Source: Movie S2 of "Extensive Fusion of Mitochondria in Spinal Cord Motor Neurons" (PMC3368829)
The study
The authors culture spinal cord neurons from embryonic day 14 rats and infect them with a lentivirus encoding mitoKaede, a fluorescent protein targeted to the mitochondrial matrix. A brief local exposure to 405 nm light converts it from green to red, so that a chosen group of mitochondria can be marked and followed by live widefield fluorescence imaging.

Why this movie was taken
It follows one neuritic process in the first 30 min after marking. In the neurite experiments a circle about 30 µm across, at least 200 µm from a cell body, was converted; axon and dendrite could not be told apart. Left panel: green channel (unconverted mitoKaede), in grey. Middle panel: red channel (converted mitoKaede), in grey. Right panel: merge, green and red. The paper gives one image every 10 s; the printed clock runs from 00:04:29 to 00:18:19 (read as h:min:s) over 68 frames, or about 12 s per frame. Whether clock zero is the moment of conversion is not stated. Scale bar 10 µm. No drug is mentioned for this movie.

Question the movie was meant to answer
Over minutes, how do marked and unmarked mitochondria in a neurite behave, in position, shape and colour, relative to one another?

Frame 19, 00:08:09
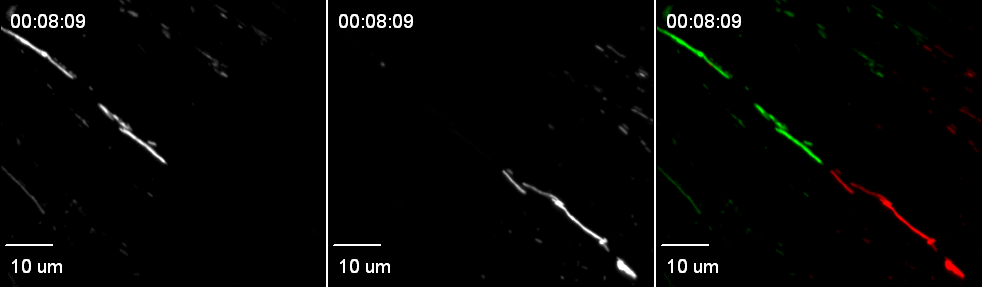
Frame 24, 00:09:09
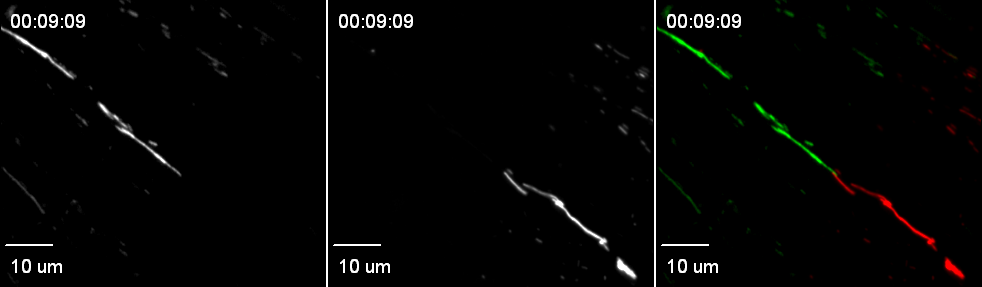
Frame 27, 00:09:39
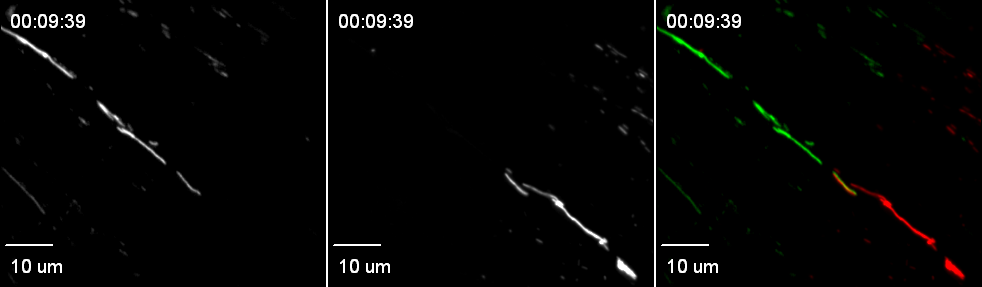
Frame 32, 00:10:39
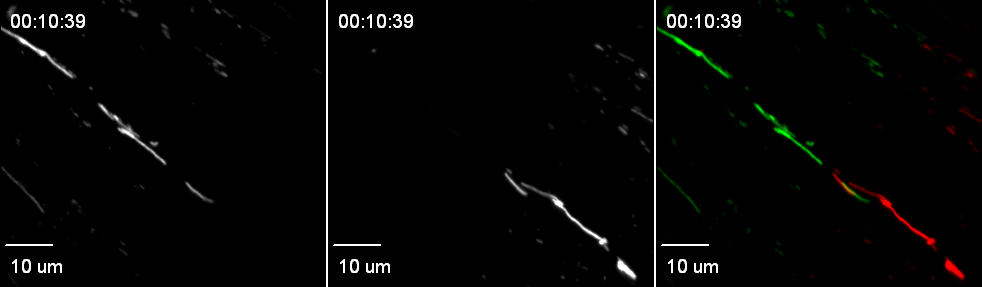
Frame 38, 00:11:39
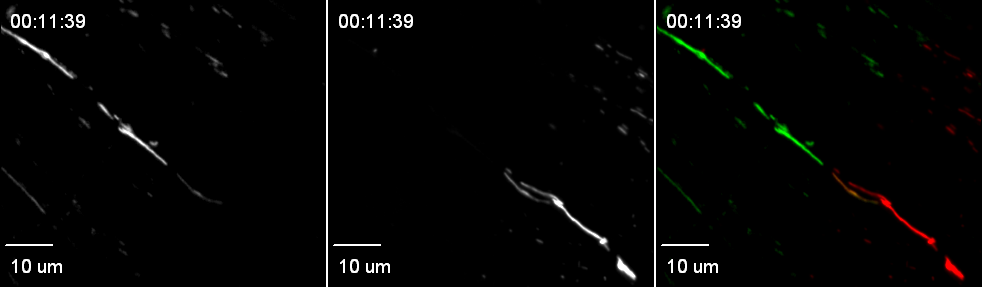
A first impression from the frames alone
Fusion starts when the pair begins to slide, not during the long static overlap. Seen: the unconverted mitochondrion lies along nearly the whole converted one from about 9:39 to 10:29 without detectable exchange. It then slides about 3 µm by 10:39, reducing the overlap. A first trace of mixing appears at 10:49, and both labels have redistributed by 11:09. Maximum contact area was therefore not sufficient, and exchange followed within 10-20 s of movement restarting. Inference: sliding may bring a competent site, such as a tip, into register, or motor tension may promote tethering or membrane remodelling. Known: outer-membrane tethering precedes OPA1-dependent inner-membrane fusion, so the delay could instead be an ordinary maturation time that ended by chance near the movement. Exchange during the static overlap would also be hard to see, although the bare end uncovered at 10:39 argues against complete mixing by then.

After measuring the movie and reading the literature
Two mitochondrial pairs moved again just before mixing
In 2 of 2 resolved fusions filmed in nerve-cell processes, a mitochondrion slid onto its partner, lay still for about 50 s to 2.5 min without visible mixing, and then moved again within 10 to about 60 s before contents visibly mixed; about a dozen other stop-and-restart movements showed no clear mixing, so a causal link is untested.

Whether movement causes fusion could not be tested here: there are two resolved fusions, frames 10-30 s apart, and no measure of hazard. What can be seen is an order of events, and it holds in 2 of 2.

In Movie S2 an unconverted mitochondrion stretched from a longer one, slid about 6 um over a converted one and detached. From 9:39 to 10:29 the two lay along nearly the same 7 um, still to about 0.1 um. At 10:39 the green one had moved 3 um. That exposes a bare end on each partner: the red one's holds almost no green (0.19, from 36.7), the green one's no red (0.00). At 10:49 red appears in the green front (1.84), rising to 8.8, 13.7 and 18.2, while green enters the red rear. Drift, saturation and bleaching do not explain this. Displayed green falls 44% on mixing, so dim signal may be compressed and a small earlier leak cannot be excluded.

In Movie S3 a mobile green mitochondrion parks on its partner for 2.5 min, moves 1.2 um by 53:13 with intensity unchanged, and loses signal into it from 53:49.

Several measurements go against a trigger role. In both events the first slide along the partner gave no mixing. In S4 and S5, 12 flagged restarts over red mitochondria gave no clear signal loss, so roughly 2 of 14 restarts were followed by mixing; those tracks are rough and contact there is unresolved. Nor do organelle ends explain it well. In S2 mixing starts with one end over the other, but the ends were matched earlier too. In S3 mixing begins before the green reaches its partner's swollen end, and a 90 s stay beside that end had given none.

So broad overlap is not enough for visible exchange in these two pairs. The simplest account is a dwell of minutes before fusion, ending near a movement by chance; repositioning remains a live rival, and a hidden early pore is possible.

The paper reports both fusions and suggests limited movement may help neighbours fuse, but gives no timing, and Figs 3-5 do not plot these events. Known already: fusion in neurons depends on trafficking, and one contact in 14 fuses. The kiss-and-run paper most likely to have described this could not be opened. What is left is a clear two-event example of a known kind.

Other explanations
1. Repositioning brings a competent site, such as an organelle end, into register: about 30%. For: the order, 2 of 2; in S2 the first mixing has the green trailing end (6.5-7.8 um) over the red leading end (about 9.3 um), with a two-colour spot at 8-9.5 um until about frame 42. Against: in S2 the ends were already matched while still; in S3 mixing began with the green centred at 8.8-9.1 um, short of the swelling at about 10.5 um and the red end near 12 um, and it reached the swelling only at frame 30, after mixing had begun; in S3 it had also lain beside that red end for about 90 s (frames 16-19, centroid 13.6-14.0 um) without mixing.
2. Common cause or reverse order: a small early pore or remodelling step re-engages or frees the motors, the leak hidden by the display: about 18%. For: dim signal is suppressed. Against: bare ends read 0.00 and 0.19 at 10:39.
3. Tension triggers fusion: about 4%. For: tapered, dim green front at frames 32-33. Against: no force measured; restarts without mixing.
4. Exchange already under way in the static overlap and merely uncovered: about 3%. Against: bare ends at frame 32.

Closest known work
Nearest opened: PMC4798454 (Kaasik abstract): in neurons fusion depends heavily on trafficking and only one in 14 contacts fuses. Same: contact alone is not sufficient, motility matters. Differs: motility is treated as raising encounters. Left as new: only the order still overlap, renewed movement, mixing, in 2 events.
PMC9626967 (opened, passages): review of transient fusion; no stop-then-move timing in those passages.
PMC10052876 (opened, passages): SLC25A46 at tips and branches marks nearly all fusion/fission events; no timing from movement to fusion in those passages.
Not opened: Liu 2009 kiss-and-run, PMC2771091 (not in the collection), the likeliest prior report on motility around fusion, so novelty against it is untested. Abstracts only: PMC4801864, PMC9725753, PMC7478960 and PMC10998583.

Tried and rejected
Drift (at most 0.1 px in S2; up to 0.6 px in S3, small against a 1.2 um move), saturation (none on the S2 path) and focus (frame 29 blurred, edges and sums agree) rejected. Bleaching rejected: the long green mitochondrion stays at about 65,000-70,000. Exchange hidden by overlap rejected by the bare ends of frame 32. Simple clipping rejected as the reason for the green loss; display non-linearity likelier, not proven. My first reading, that an organelle end coming into register sets off fusion, was demoted because S3 mixing starts before the green reaches the swelling and an earlier stay at the red end gave none. Hazard test not run: two events, and S4/S5 tracks too rough for a rate.

